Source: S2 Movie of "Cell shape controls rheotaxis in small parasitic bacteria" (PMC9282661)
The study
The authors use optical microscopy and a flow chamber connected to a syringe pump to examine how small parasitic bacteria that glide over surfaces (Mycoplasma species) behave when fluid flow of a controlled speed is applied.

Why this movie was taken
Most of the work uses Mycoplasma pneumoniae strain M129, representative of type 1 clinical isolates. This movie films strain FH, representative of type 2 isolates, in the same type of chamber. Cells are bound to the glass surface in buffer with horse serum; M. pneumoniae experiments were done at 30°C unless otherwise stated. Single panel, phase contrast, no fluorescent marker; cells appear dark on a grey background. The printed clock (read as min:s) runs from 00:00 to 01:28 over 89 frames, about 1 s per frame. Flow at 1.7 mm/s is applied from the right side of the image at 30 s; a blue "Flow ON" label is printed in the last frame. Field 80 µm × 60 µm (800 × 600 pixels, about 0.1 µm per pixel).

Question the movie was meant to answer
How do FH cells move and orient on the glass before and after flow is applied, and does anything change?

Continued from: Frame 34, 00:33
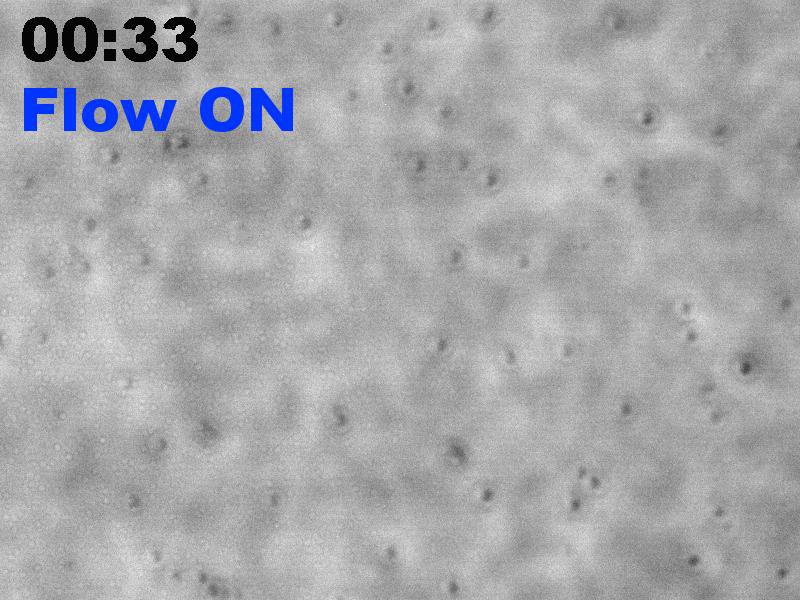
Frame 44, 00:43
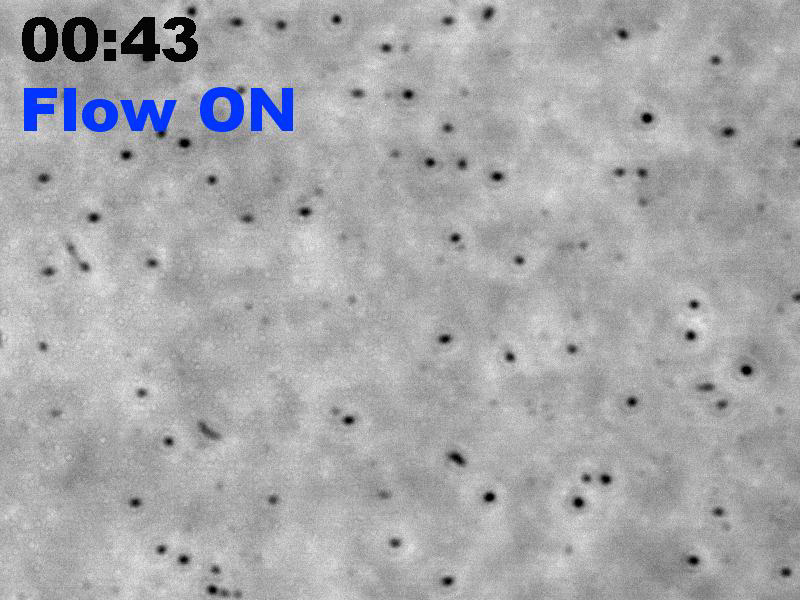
The FH cells now respond to flow, with motile cells turned toward it and gliding upstream. Most of the turning happens fast: when focus returns at 34-35 s, most elongated bodies already lie within 30° of the flow axis, and cells that had headed downstream or circled have swung round within about 4 s of flow onset. Over the next 8 s nearly all motile cells gain ground toward the inlet, several by 1 to 1.4 µm, and hardly any goes downstream. Drag pushes the opposite way and stationary neighbours hold their places, so neither passive transport nor stage drift explains this; adhesin-driven gliding must be doing the work. Their pace is about 0.1 µm/s, at most 0.2, roughly half that before flow. The motor may be loaded by drag, but the load is not measured here; in other work FH stalls only near 20 pN (PMC8498583).

Some cells turn late: near the centre, an oval cell swings from an oblique axis to nearly along the flow between 36 and 40 s, then stays there. The short elongated cell has tilted by nearly 40° since 29 s, its free end carried downstream. Probably drag swings the rear downstream around an anchored leading pole, pointing the motor upstream without flow sensing, although active sensing is not excluded.

The other two elongated, non-gliding cells keep their oblique axes, probably held at several points, though one bows slightly.

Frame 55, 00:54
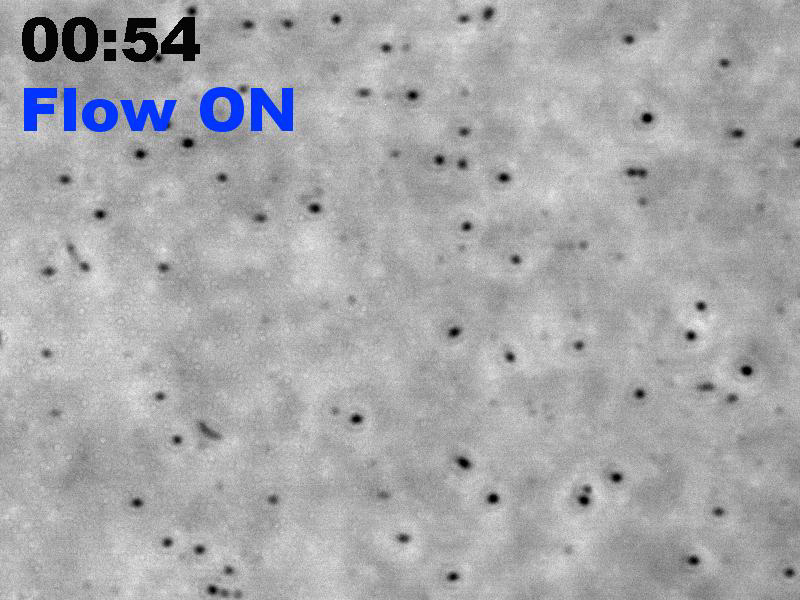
The FH cells now sustain upstream gliding. Over 11 s most motile cells gain ground toward the inlet in steady steps, typically 0.6 to 1.6 µm, while only one near the centre slips slightly downstream. Their net pace, about 0.1 µm/s, remains about half the pre-flow speed, and no well-focused cell visibly leaves the glass. The cells that circled before flow now run nearly straight, so the flow overrides their own curvature.

Alignment is still a bias. Several cells climb obliquely, and one small cell in the lower-right group glides about 1.2 µm across the flow until it touches a neighbour. An oval cell near the centre tilts again as its path bends, keeping its upstream heading. If drag only biases where the trailing body lies, as a weathervane would, each motor could still wander around that axis; this remains a guess.

A cell at upper right closes on a stationary neighbour, from about 2.2 to 1 µm, by moving upstream.

The short elongated cell at lower centre glides too, advancing about 0.8 µm along its oblique axis; the other two stay put.

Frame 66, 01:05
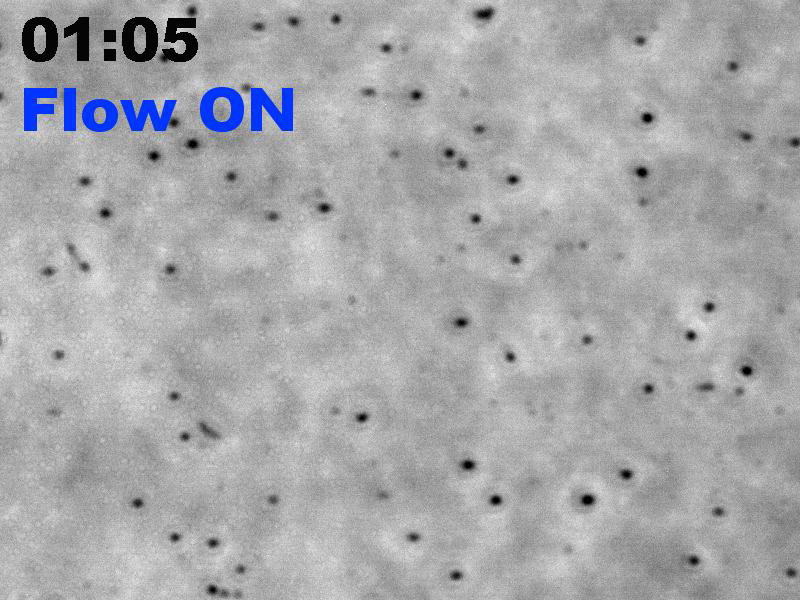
The motile FH cells keep working against the drag. Most gain about 0.6 to 1.4 µm toward the inlet in 11 s, still close to 0.1 µm/s, and neither a detachment nor a clear downstream run is visible. Several stationary cells hold their places, so this is not stage drift.

Alignment also improves in cells that had been oblique. The short elongated cell at lower centre swings close to the flow axis around 58 to 63 s, and an oval cell near the centre does so around 61 to 63 s, after climbing obliquely. These turns, so long after flow began, fit drag acting gradually while adhesins release and rebind, though the poles remain unresolved.

Because headings are now shared, motile cells run into stationary ones upstream. At upper right, one closes the last 1 µm and merges into its neighbour's outline; a lower-right pair also merges. They probably overlap or press together; fusion is not implied. The other two elongated cells stay oblique and fixed.

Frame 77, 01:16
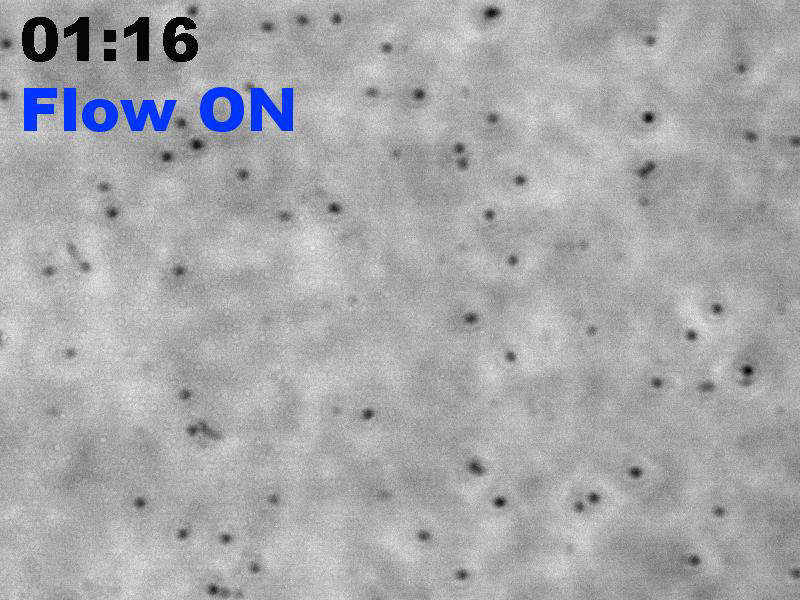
The motile FH cells keep climbing against the flow. Most gain about 0.6 to 1.3 µm toward the inlet in 11 s, still near 0.1 µm/s, so adhesin pulling shows no sign of tiring after more than 40 s of drag. Alignment remains a bias: one upper-middle cell and one near the centre take clearly oblique courses, and the short elongated cell at lower centre, lately flow-aligned, tips back off the axis.

Meetings upstream are again temporary. The merged lower-right body resolves into two cells about 1.8 µm apart; one moves ahead while the other ends about 0.8 µm downstream of the merged centre, perhaps slipping in the flow or gliding that way. The upper-right pair now shows two lobes, probably because the mover is passing its stationary neighbour. Both separations support overlap rather than fusion, and are too fast for division.

New contacts form too, including a small cell reaching the fixed elongated cell at lower left. Softer outlines late in the interval reflect focus, so changes in cell shape are uncertain. No detachment is evident.

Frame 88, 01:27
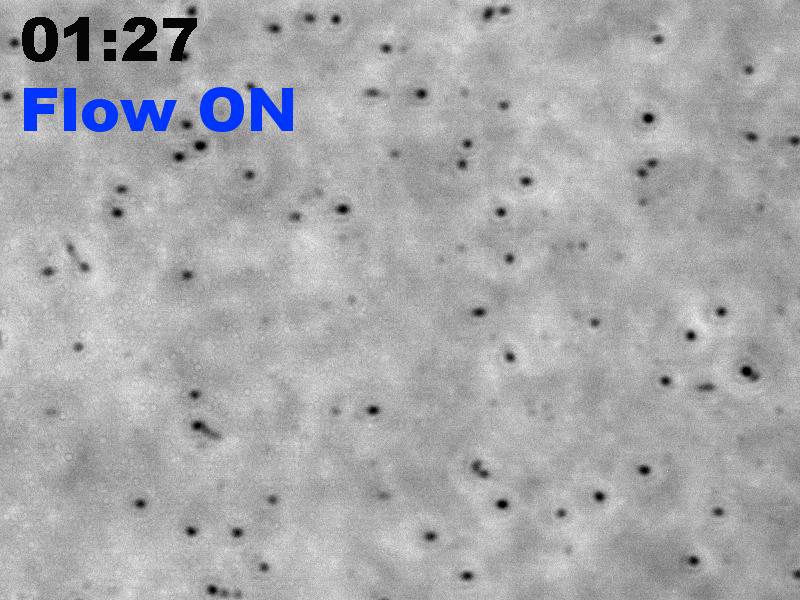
After nearly a minute of flow, most motile FH cells still pull upstream, typically gaining 0.5 to 1.3 µm in 11 s. This is again slower than before flow, and stationary neighbours rule out stage drift. Near the centre, an oval cell swings from oblique to nearly flow-aligned by 82 s while advancing, which fits drag on a trailing body behind an anchored motor pole.

Alignment remains probabilistic. In the lower-right group, the small cell that separated from its neighbour now moves about 2 µm downstream in steady steps, the clearest exception so far. That steadiness makes gliding with the flow more likely than the slip suggested earlier, though gradual bond slippage could look similar.

The short elongated cell at lower centre, now back in focus, is bent into two lobes set at an angle. It may be a folded long cell, a dividing cell whose halves pull apart, or two cells that lay together; the frames do not decide.

Contacts still resolve: the upper-right pair separates into two bodies, and at right a small cell rounds a stationary neighbour to its upstream side. The small cell at lower left now overlaps the fixed elongated one. No detachment is evident, so FH cells show sustained upstream bias without losing individual steering.

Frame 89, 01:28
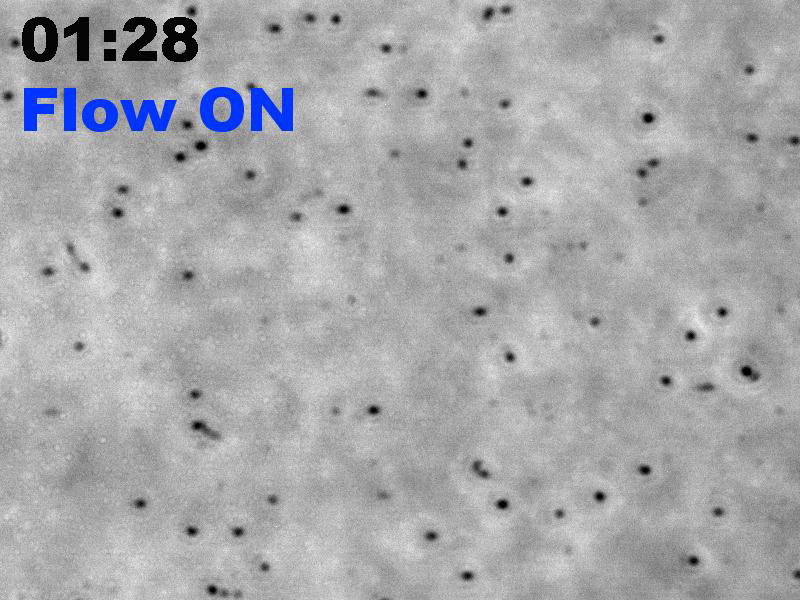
The motile FH cells are still creeping upstream in the last second, with no sign of a new phase. Many gain only about 0.1 µm toward the inlet, barely above measurement error, but the shared direction continues their earlier pace. Several dark compact cells and the fixed elongated cell at lower left hold their places, so the whole field is not drifting. The small lower-right cell steps about 0.2 µm further downstream, keeping to its exceptional course. No cell visibly detaches.

Overall, FH gliding changes from mixed and often looping headings before flow to a shared upstream bias during it, at about half the speed. The simplest explanation remains drag swinging the rear downstream of an anchored motor pole, which then pulls against the flow; that none of the circling cells keeps circling fits such an aligning torque. Unresolved poles leave that mechanism unproven and active sensing possible. In the host, such a bias might help cells hold or move against airway fluid flow, but this movie does not test that.

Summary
*M. pneumoniae* FH cells glide as adhesins at one pole, probably the unresolved attachment organelle, bind, pull on and release sialylated oligosaccharides on the serum-coated glass. From 00:00 to 00:29, without flow, just over half of the cells glide at typically 0.2 µm/s (range about 0.1–0.35) on independent, curving headings; about a quarter of these circle on loops 1–3.5 µm across, in either sense. Pairs meet and part, loose bodies tumble past, and a subset stays fixed. At 00:30–00:33 flow arrives, most bound cells hold, a few bodies begin to swing, and focus is briefly lost. By about 00:35 most elongated bodies lie near the flow axis, and motile cells work upstream from then on. They continue to 01:28, with net gains of about 2–5.5 µm in most gliders between 00:43 and the end, up to about 8. None of the circling cells keeps circling; some climb obliquely, and one small cell runs downstream. No well-focused cell visibly detaches. Probably drag swings the rear behind an anchored leading pole, and the motor then pulls against the flow.

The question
The movie answers the movement part clearly. Before flow (00:00, 00:18, 00:29) FH headings are balanced, about as many upstream as downstream; during it (00:43 to 01:28) nearly all motile cells move toward the inlet while fixed neighbours hold their places, ruling out stage drift. One cell left of centre moves downstream between 00:18 and 00:29, then about 4 µm upstream from 00:43 to 01:28. Orientation is answered for the elongated bodies: about half lie within 30° of the flow axis before flow and about four fifths by 00:35, but many bodies are nearly round and their poles unresolved. Gliders also slow by about half: the same cells go from about 0.21 to 0.09 µm/s, and almost every one slows. Why is open, since the drag on a cell is not measured here and FH stalls only near 20 pN in other work (PMC8498583). There is no unperturbed control, flow-off period or strain comparison in this movie; the companion M129 movie, at a lower flow speed, shows the same upstream shift.

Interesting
A non-gliding body at right lies about 60° off the flow axis at 00:29, swings to about 20° by 00:31 and to within 10° by 00:35, then stays there to 01:28 with little displacement. Drag may align a cell without gliding. I am fairly sure of the turn, less sure that the body is a single living cell. Flow over non-gliding but binding mutants, or energy-depleted cells, would test this.

Two elongated cells at left keep their oblique axes throughout, while the short elongated one at lower centre turns by nearly 40° at flow onset, later glides, and ends bent into two lobes. Multipoint anchorage, perhaps during division, could resist both drag and gliding; the persistence is clear, the cause a guess. Labelling attachment organelles and adhesins would show how many anchors each has.

Cells that circled before flow run almost straight upstream during it, apart from one that stops. An aligning torque from drag may outweigh each cell's own turning bias. Slower flows should show where looping returns.

A small lower-right cell separates from a neighbour after 01:05, then moves steadily downstream until 01:28. It may be gliding without feeling enough drag to turn, or its bonds may be slipping. One cell supports neither strongly. Tracking labelled poles, stopping the flow, and blocking binding with free sialyllactose could separate them.

